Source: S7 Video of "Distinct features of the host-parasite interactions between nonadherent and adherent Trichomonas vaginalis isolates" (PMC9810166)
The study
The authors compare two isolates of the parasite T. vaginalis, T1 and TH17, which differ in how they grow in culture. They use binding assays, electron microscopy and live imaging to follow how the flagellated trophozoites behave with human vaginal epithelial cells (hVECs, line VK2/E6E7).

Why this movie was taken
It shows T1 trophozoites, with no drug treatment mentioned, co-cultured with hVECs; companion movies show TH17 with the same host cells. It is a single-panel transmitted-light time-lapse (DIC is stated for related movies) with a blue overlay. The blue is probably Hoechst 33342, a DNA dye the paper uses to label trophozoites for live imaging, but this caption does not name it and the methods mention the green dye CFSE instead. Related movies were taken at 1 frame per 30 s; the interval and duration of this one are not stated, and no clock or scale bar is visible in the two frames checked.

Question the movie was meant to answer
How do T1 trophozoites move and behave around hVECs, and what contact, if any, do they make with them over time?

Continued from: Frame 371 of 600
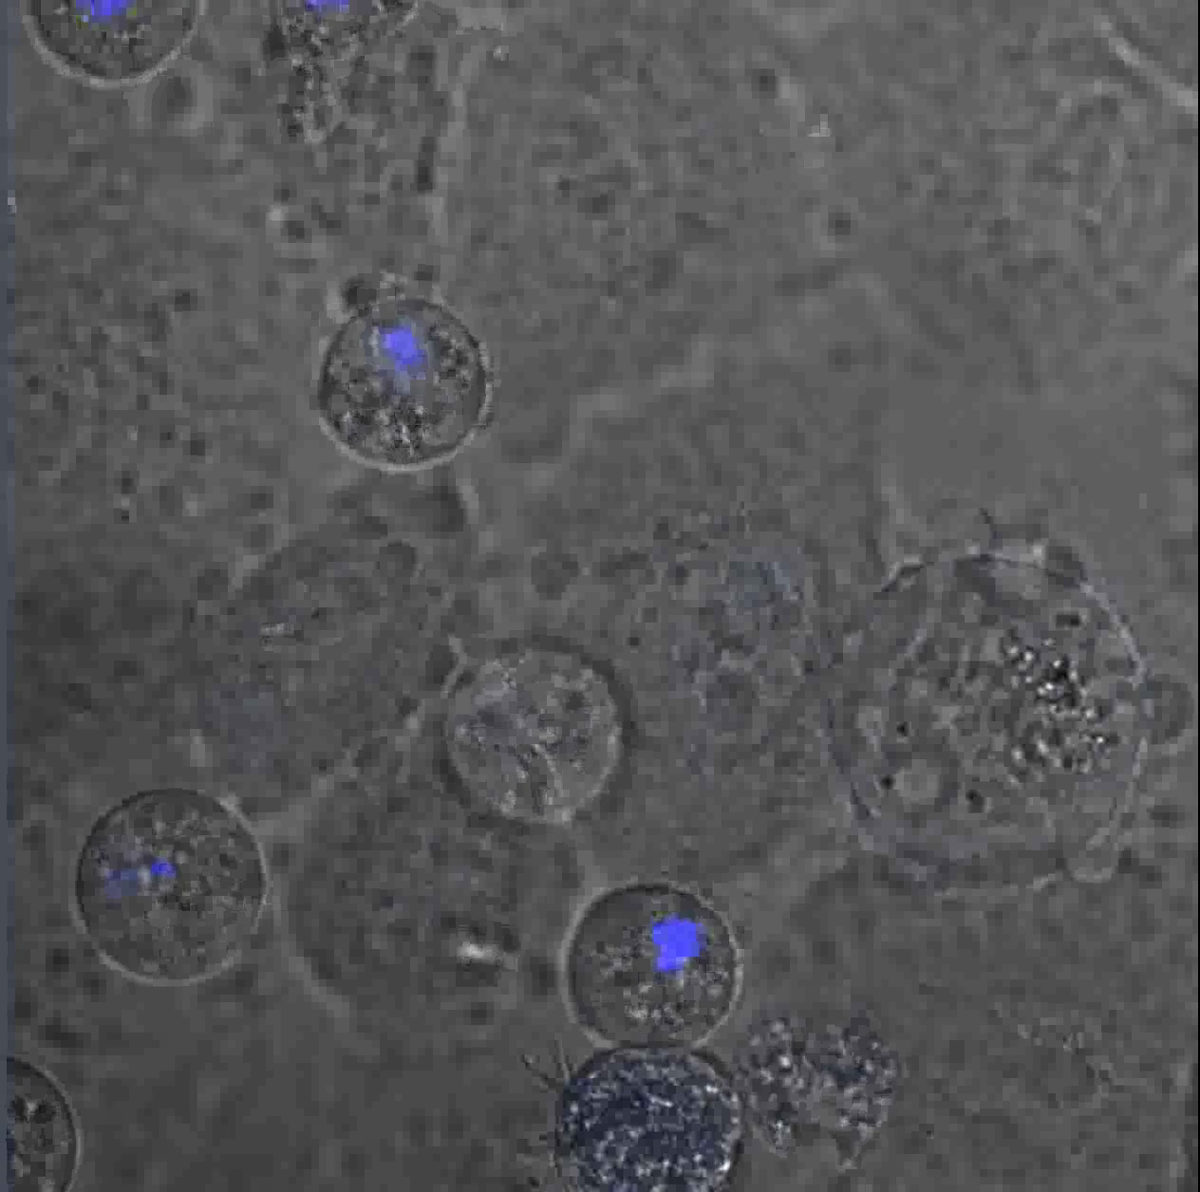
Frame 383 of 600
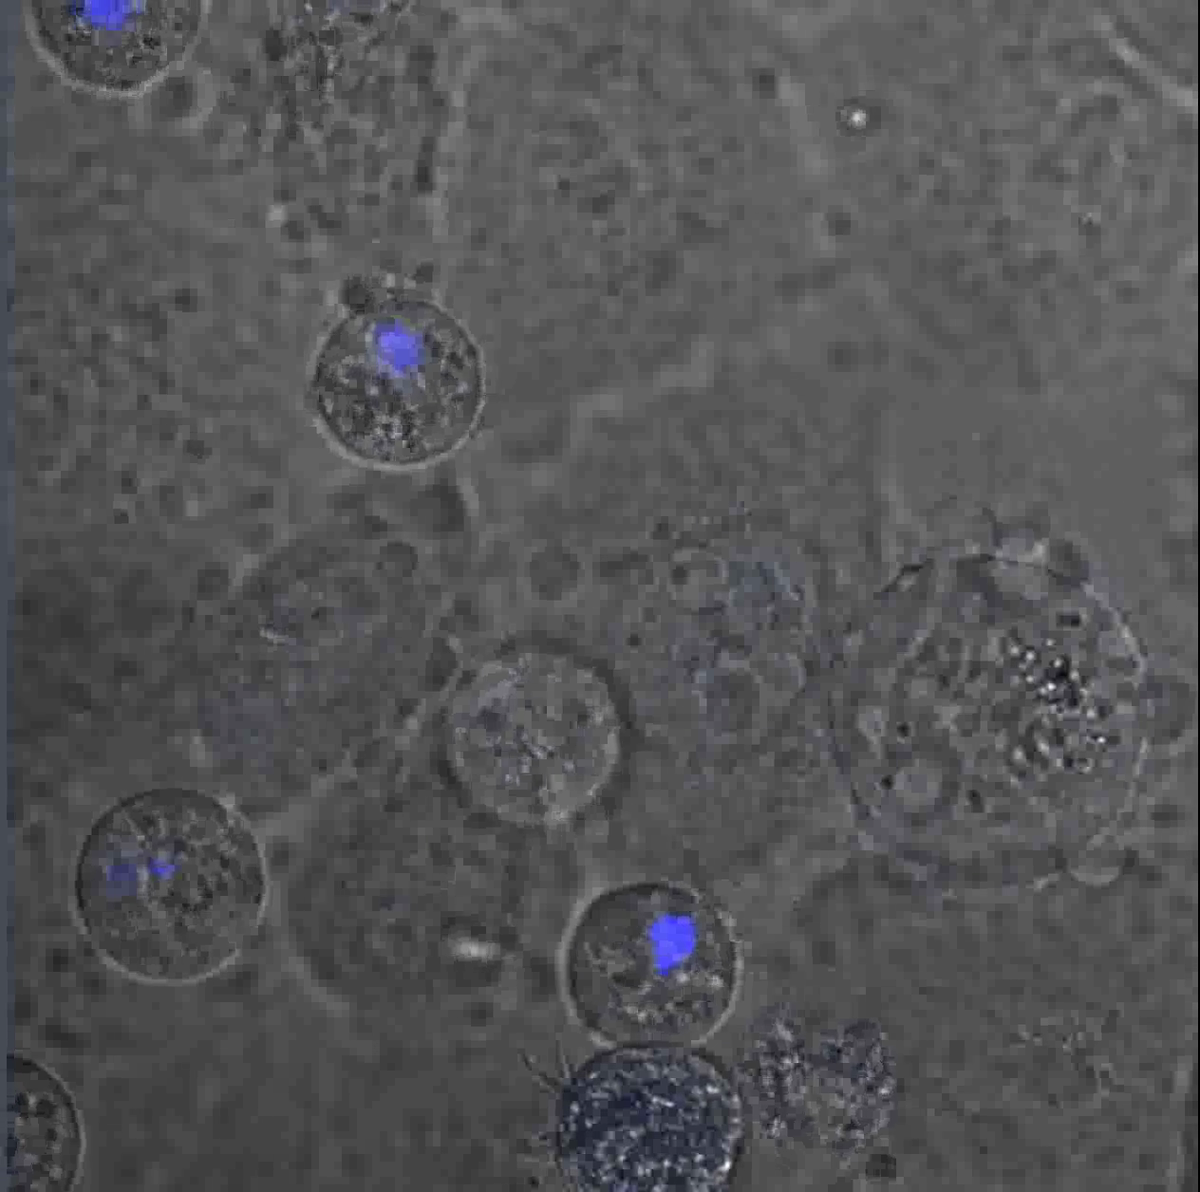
The T1 cells stay loosely placed and rounded, with no new grip on the epithelium. The ruffled cell slides sideways by a few percent of its diameter, while the dark body stays at its border-facing edge and its knobs become less distinct. The cell at the field edge above it creeps a little farther into view.

In the central cell, the streak is shorter and fainter but still meets the bright spot on the lower margin, so an internal fibre remains the better reading. The lower cell's granules regroup and its nucleus becomes more tapered, then both hold. The ragged cell's label nearly disappears. These changes come together in one step, so a slight focus change or image refresh probably contributes, and may also explain the clearer vacuole-like rings in the host cell beside the central one.

The second refractile body advances slowly, then faster, and finally steps back. This wandering favours a loose particle over directed transport. No parasite spreads on the host.

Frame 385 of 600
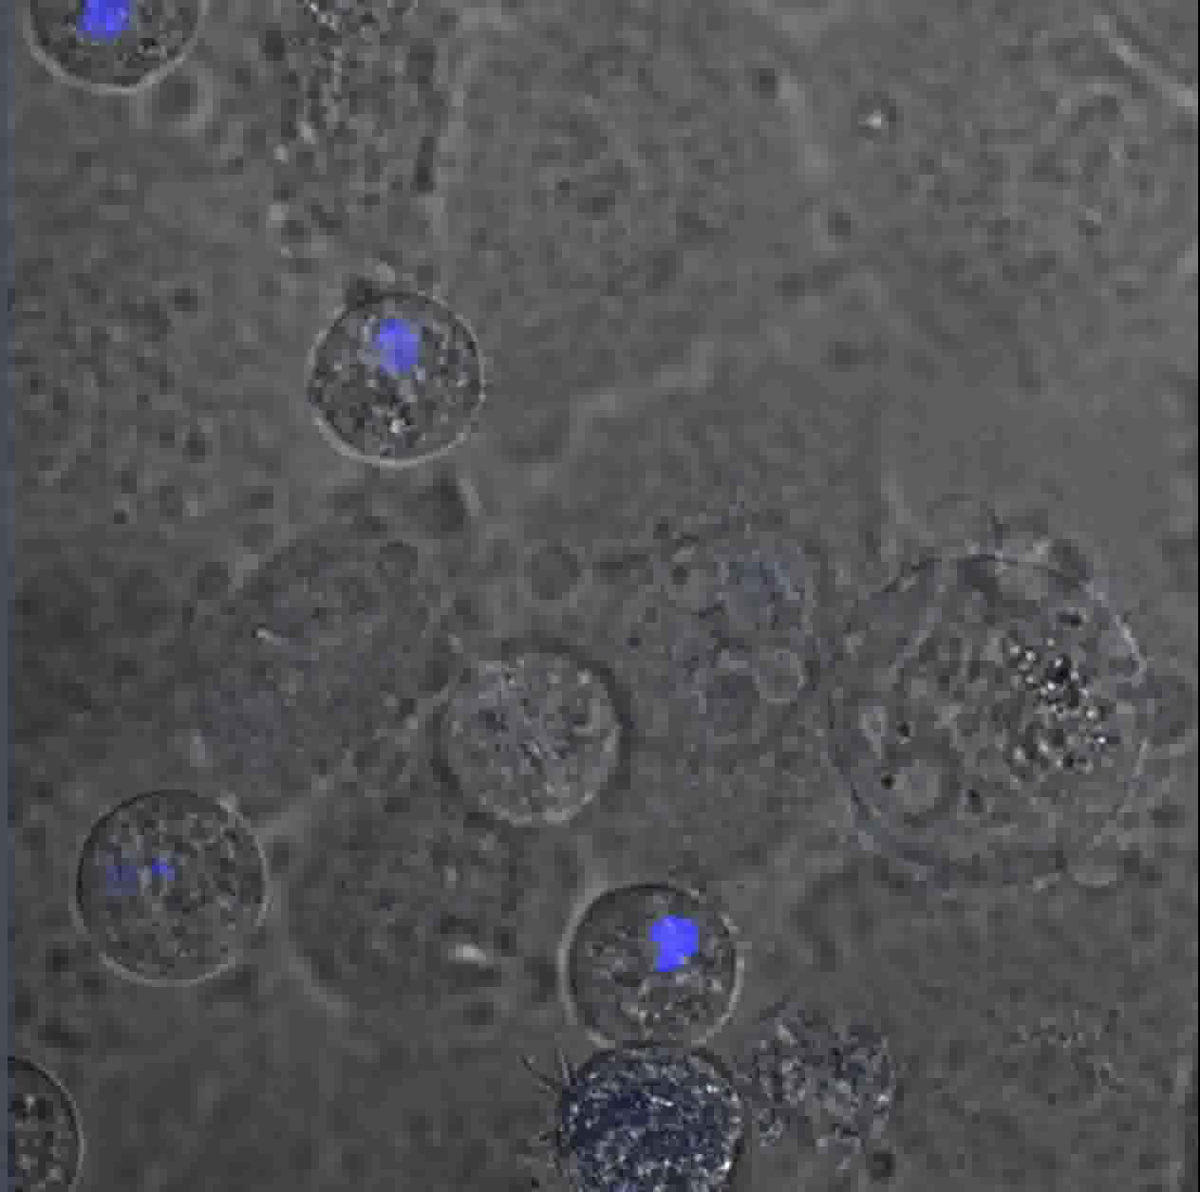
The T1 cells stay rounded and loosely held, and the only change in contact is slight: the ruffled cell edges toward the host-cell border and presses closer to the dark body there, its nucleus still facing that side. This continues its small back-and-forth movement, and it does not spread.

Granules re-sort in the central, ruffled, two-body and lower cells, while their outlines and labelled nuclei barely move, and the bright spot on the central cell's lower margin fades. This fits jostling or weak flow inside parked cells. But the rearrangement appears everywhere in one step after an almost identical frame, so an image refresh probably reveals accumulated motion, and the fading of the spot cannot be timed.

In the neighbouring host cell, one vacuole-like ring fades as another sharpens, probably through slight movement or focus. The second refractile body resumes its wandering, still fitting a loose particle.

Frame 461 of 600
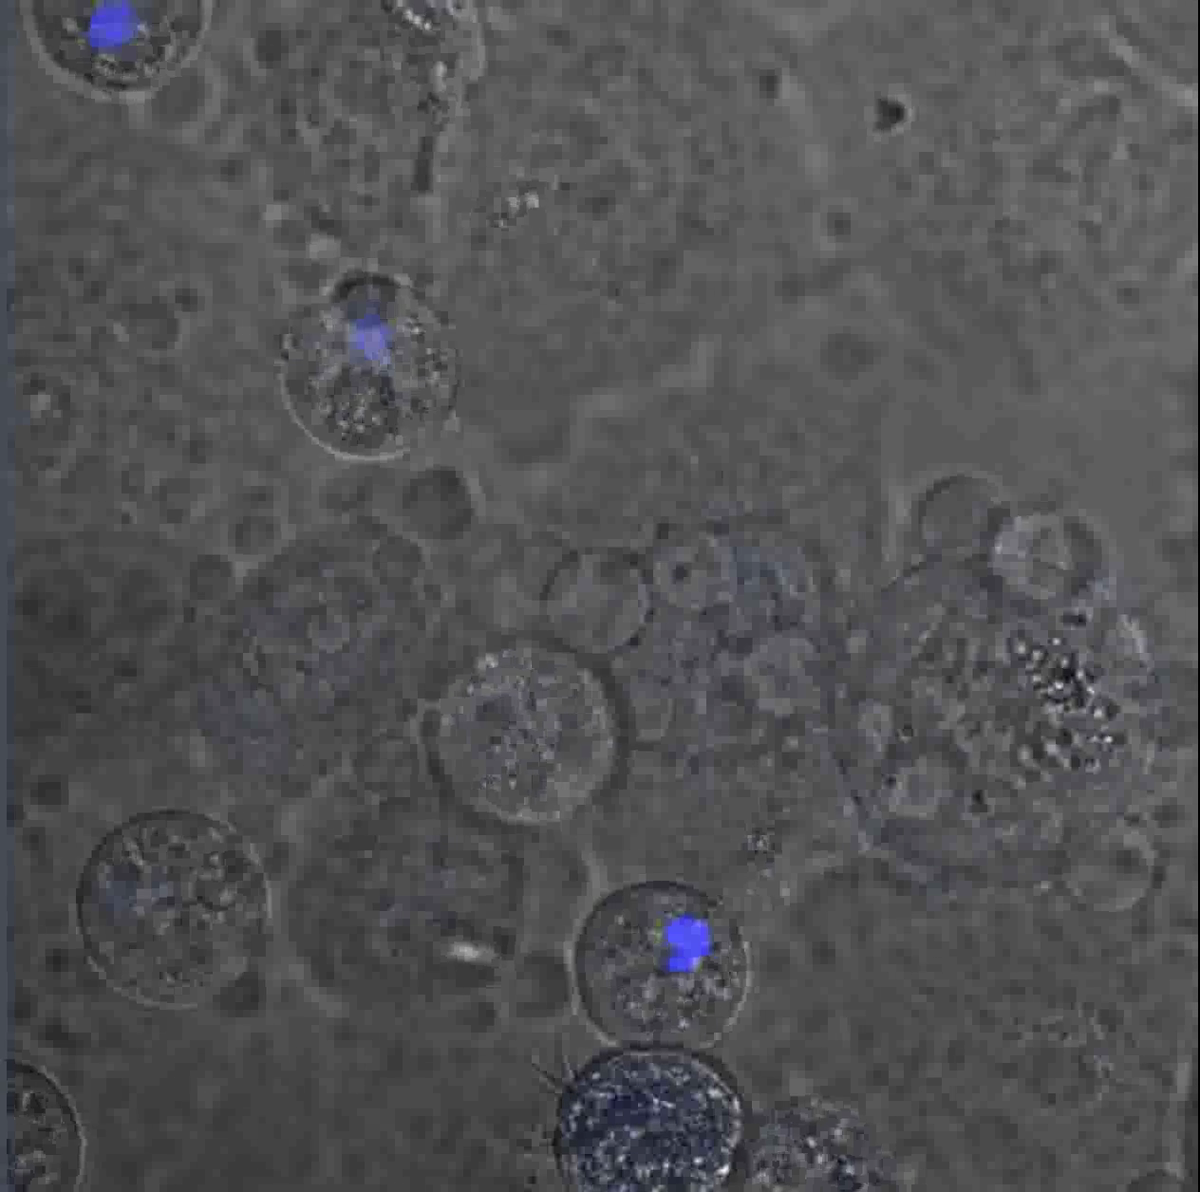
The blebbing of the epithelium becomes unmistakable. On the large fringed cell, the low domes at the upper margin swell into big, clear spheres, each roughly a quarter to a third as wide as the cell, another grows at its lower side, and much of the fine fringe disappears. Rounded outlines also enlarge around the host cell next to the central one, and these host cells take up a faint, rising label while open epithelium does not. Smooth swelling probably means membrane lifting off a weakened cortex. Secreted parasite proteases or pore-forming proteins could do this (PMC4209856), but so could imaging stress, and no parasite is spread on these cells.

The ruffled cell creeps back over the dark body, which stays at the host border and grows into a dome, so it may be a host bleb beneath the cell. The two-body cell's DNA label shrinks to a faint haze as the cell starts to drift. A granular clump appears at the lower cell's margin and moves off by nearly half a cell diameter. A ragged granular cell beside the densely granular one slides away.

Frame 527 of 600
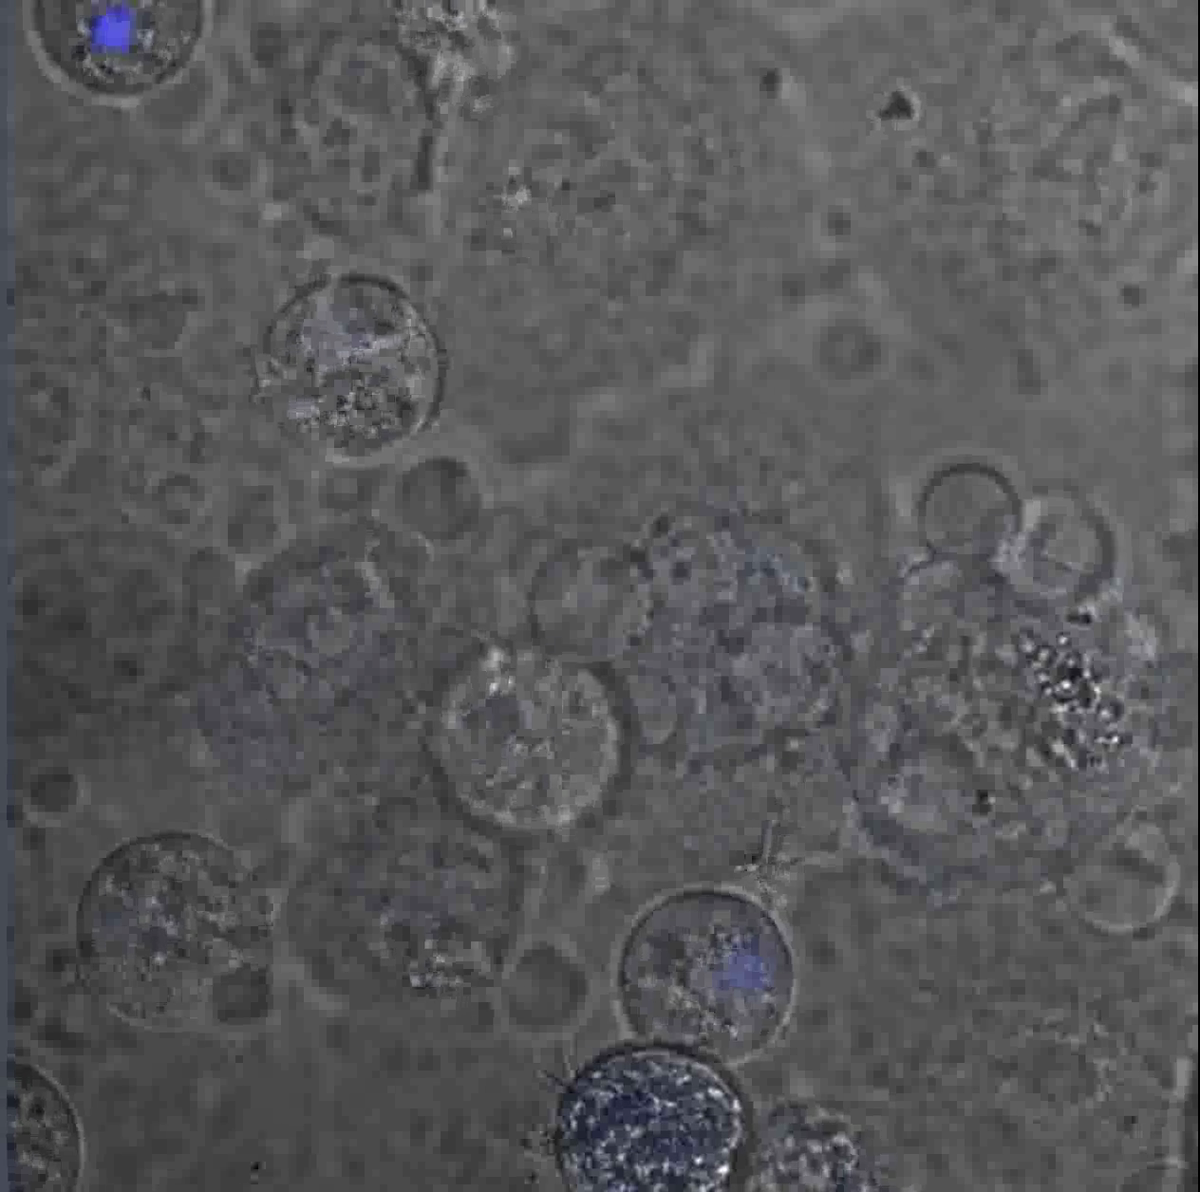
The granular clump near the lower round cell returns to that cell's margin and now carries two straight, parallel shafts, nearly half a cell diameter long, pointing across the gap toward the host cells. A refractile base with parallel shafts looks like the flagellar tuft of a trophozoite, here not visibly beating; paired filopodia or membrane threads are alternatives. The lower cell itself slides sideways over its densely granular neighbour by about a quarter of its diameter, so even this longest contact is not a fixed bond.

The lower cell's DNA label falls to a faint, diffuse patch over about 15 frames, and the ruffled cell's label fades out earlier, while the field-edge nucleus stays bright. Uniform bleaching does not fit; tilt or defocus, dye loss, or chromatin dispersal in a dying cell could.

Host blebs persist, the fringed cell's lower one enlarging modestly. The two-body cell keeps drifting until a dark sphere shows at its edge. The dark dome at the border now lies within the ruffled cell's outline but has not moved with the cell. The swivelling rod now looks like a grain cluster. No parasite flattens.

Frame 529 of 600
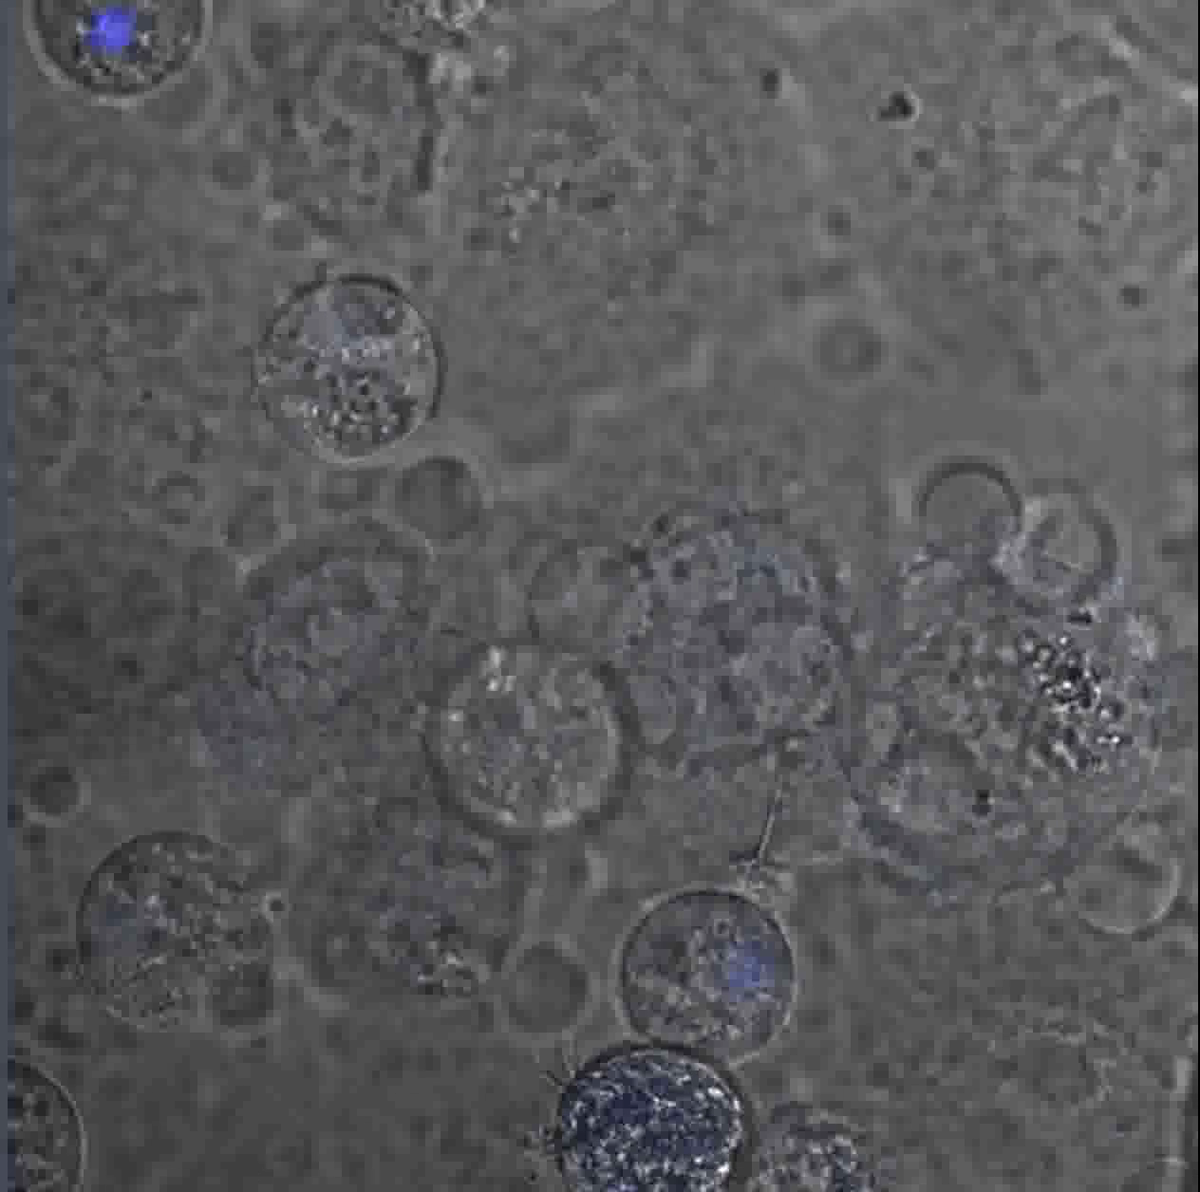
The shafts beside the lower round cell are still there, rising from the refractile clump near its margin and crossing much of the gap toward the host cell beside the central one. They look like one straight thread in these frames and longer than two frames ago, but no longer than earlier, when two lay side by side, so this is the same structure seen more clearly and not new growth. Non-beating flagella from the lower cell or a hidden parasite, a filopodium, or a membrane thread all remain possible; in other work, T. vaginalis also extends thin membrane protrusions, some from the flagellar base (PMC10270686). The clump's owner is unclear, and the tip ends short of a clear attachment, so this is not proof of parasite contact.

The sharper view arrives in one step after an almost identical frame, while granules re-sort in every parked cell, so an image refresh or slight refocusing explains it.

The lower cell keeps its diffuse label and its contact with the densely granular neighbour. Host blebs persist without clear enlargement, and no rounded cell spreads.

